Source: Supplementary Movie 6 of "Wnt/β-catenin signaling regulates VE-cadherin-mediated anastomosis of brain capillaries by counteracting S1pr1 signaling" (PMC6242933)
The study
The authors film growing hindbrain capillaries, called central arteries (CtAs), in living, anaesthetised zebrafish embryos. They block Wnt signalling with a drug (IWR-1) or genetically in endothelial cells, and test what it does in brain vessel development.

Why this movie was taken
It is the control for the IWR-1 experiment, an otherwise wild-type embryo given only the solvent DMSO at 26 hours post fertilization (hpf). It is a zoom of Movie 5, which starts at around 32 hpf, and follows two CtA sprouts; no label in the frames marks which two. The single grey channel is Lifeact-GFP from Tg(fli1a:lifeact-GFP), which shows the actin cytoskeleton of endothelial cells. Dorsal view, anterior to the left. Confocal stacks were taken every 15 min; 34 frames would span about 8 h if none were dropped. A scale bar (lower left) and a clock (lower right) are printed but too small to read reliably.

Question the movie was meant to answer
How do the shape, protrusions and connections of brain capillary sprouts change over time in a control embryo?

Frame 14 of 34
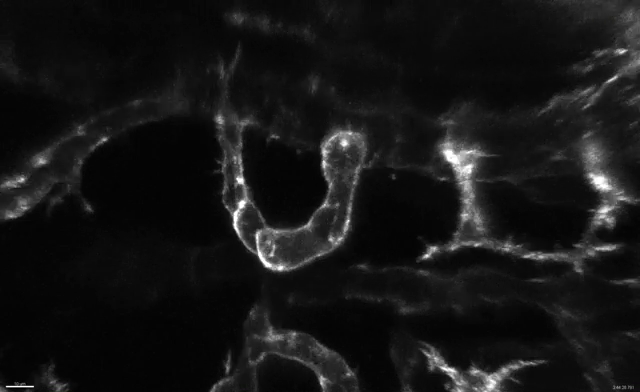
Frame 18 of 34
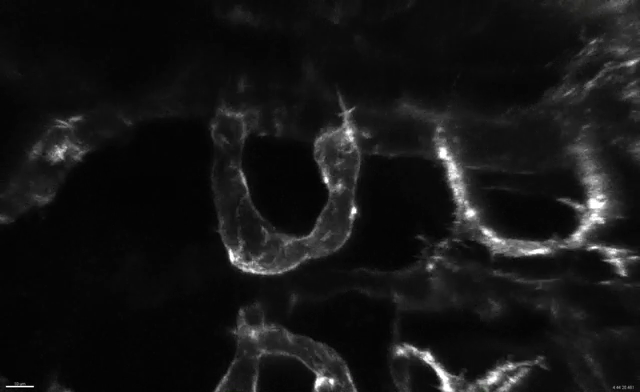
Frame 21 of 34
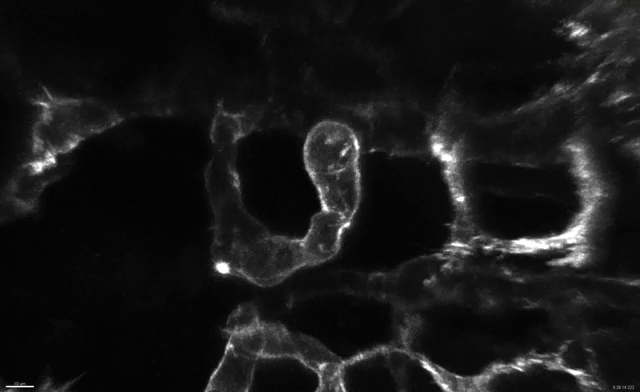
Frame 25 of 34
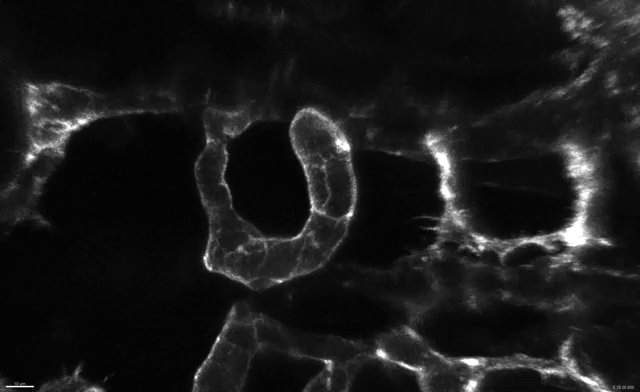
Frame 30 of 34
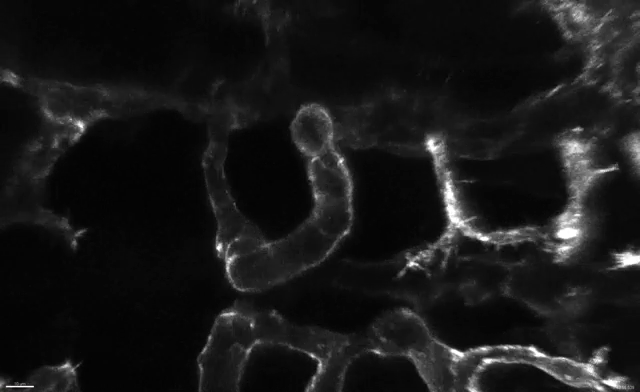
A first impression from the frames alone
A limb inflates while its root becomes a blind-looking rounded end. Seen: the dense root at frame 13 becomes a smooth knob by frame 14, carries a spike toward the channel at frames 16-19, and stays rounded through frame 34 while the limb remains wide. Inference: the sprout may separate from its parent vein as its lumen opens, leaving a fluid-filled stump that later behaves like a tip. Losing the inlet while staying inflated is unexpected. A connection running out of view in depth is the main alternative.

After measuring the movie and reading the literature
Brain capillary root swells into a rounded end
As one zebrafish brain capillary opened its lumen its base became a rounded end that later grew protrusions, but a dim side stub towards the parent vein suggests the vessel stayed connected, and no movie shows a proven detachment.

What cannot be tested comes first: whether the capillary's inlet closed. That needs a side view of the stack, dye in the blood or tracked root cells, and these movies are projections. Detachment is proven in 0 of 3 rounded roots.

Central arteries grow from a deep vein, the primordial hindbrain channel, and fuse with neighbours. Here two sprouts form a U whose cord opens into a tube between frames 13 and 14. The reader's observation holds: the right limb's dense root becomes a smooth knob, carries a forked spike at frames 16-19 and stays rounded. The limb widens from 4-5 pixels to 24 at frame 14 and 42 at frame 25; the knob peaks near 59 at frame 24 (several frames failed and are excluded). There is no splice.

The longer Movie 5 shows that the knob later becomes tip-like, with a bright cap at frame 38, then filopodia and growth over the channel. It also shows a dim stub from the knob's neck to the channel from frame 26, with no dark gap in projection. This is a candidate for the missing link, though its depth and patency are unseen.

I counted lumenised limbs in close views of two embryos. Three of six have a clear rounded root. Two of those three have a dim stub to the vein: the index limb and the fourth limb of Movie 5. The third, Movie 9's middle limb, speaks against me: no stub is detectable beside its knob, and it bridges to the next limb. Only one of three rounded roots, the index one, was followed into later filopodial outgrowth. Movie 9's left limb has a dim side root plus a separate lumenised protrusion, a related but different arrangement. Movie 11 is suggestive, Movie 1 shows no knob, Movie 3 stops too early.

Fixed lateral controls show most roots reaching the vein, a few not traceable. Control tracer fills rounded ends at 48 hpf, by an unknown route.

I favour a still-connected vessel whose dorsal elbow, seen end-on, bulges as the lumen opens. Detachment remains possible at about 18 percent for this limb; detachment plus conversion to a second tip I put at 12 percent. Pruning fits poorly because the limb inflates; a kugel cyst is unlikely because the knob is tube-wide and later filopodial.

The paper prints the knob in Fig 2e and similar roots in Supplementary Fig 4 but, in what I read, does not discuss them. What is left as new is one followed root-to-tip outgrowth.

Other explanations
1) True detachment, lumen fed through the partner limb (about 18% for the index limb). For: sharp rounded edge, sudden loss of the dense root, retraction-like spike; Movie 9 middle limb, with a root brush of filopodia, a knob, no detectable stub and a bridge to the next limb. Against: stub in 2 of 3 knobs; though a stub could be a remnant or a re-connection. Movie 9's missing stub may only be below the display range (its parenchyma reads 0.3-0.7). 
2) Kugel-type abluminal cyst (about 6%): Movie 11 rings and balls at frames 15-32 resemble this. Against: the index knob is tube-wide, continuous with the tube, and becomes filopodial. 
3) Pruning of the root (about 5%): in published pruning the lumen collapses or cells rearrange before detachment; here the limb widens. It is the left limb that narrows (34 to 17-21 px). 
4) Splice or display artefact (about 1%): same event in Movie 5 and Fig 2e; frame differences normal.

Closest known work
Nearest opened: PMC6242933 itself (passages and figures): prints this event as lumen completion, without describing the root. Nearest other paper opened: PMC3795766 (passages): pruning of a zebrafish cranial vessel, where a perfused branch becomes partly unicellular and detaches; shared theme is detachment in head vessels, but it ends in regression, not an inflated end. PMC10110397 (opened, passages): kugeln, spherical abluminal protrusions on cerebral vessels; similar shape, but cysts rather than vessel ends. PMC11841990 (opened, passages): hydrostatic pressure and actin in trunk tip cells; no root. Not opened, openings of search hits only: PMC4401649, PMC3419171 (pruning). The original kugel paper was not found by search. Left as new: one followed case of a lumenised CtA root end becoming filopodial and growing over its parent vein.

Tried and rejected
Mask widths rejected: knob merged with channel. Stub contrast at Movie 5 frames 14-23 rejected: contaminated by the limb. Splice and saturation check negative. Lateral Movie 3 ends too early. Movie 1 roots taper, but signal fades at frames 18-20. My earlier statement that the rounded end repeats in 2 of 2 independent movies was too strong; narrowed to clear in Movie 9, suggestive in Movie 11. Scale bar label unreadable, so sizes stay in pixels. No search found CtA root detachment; that is weak evidence of absence.

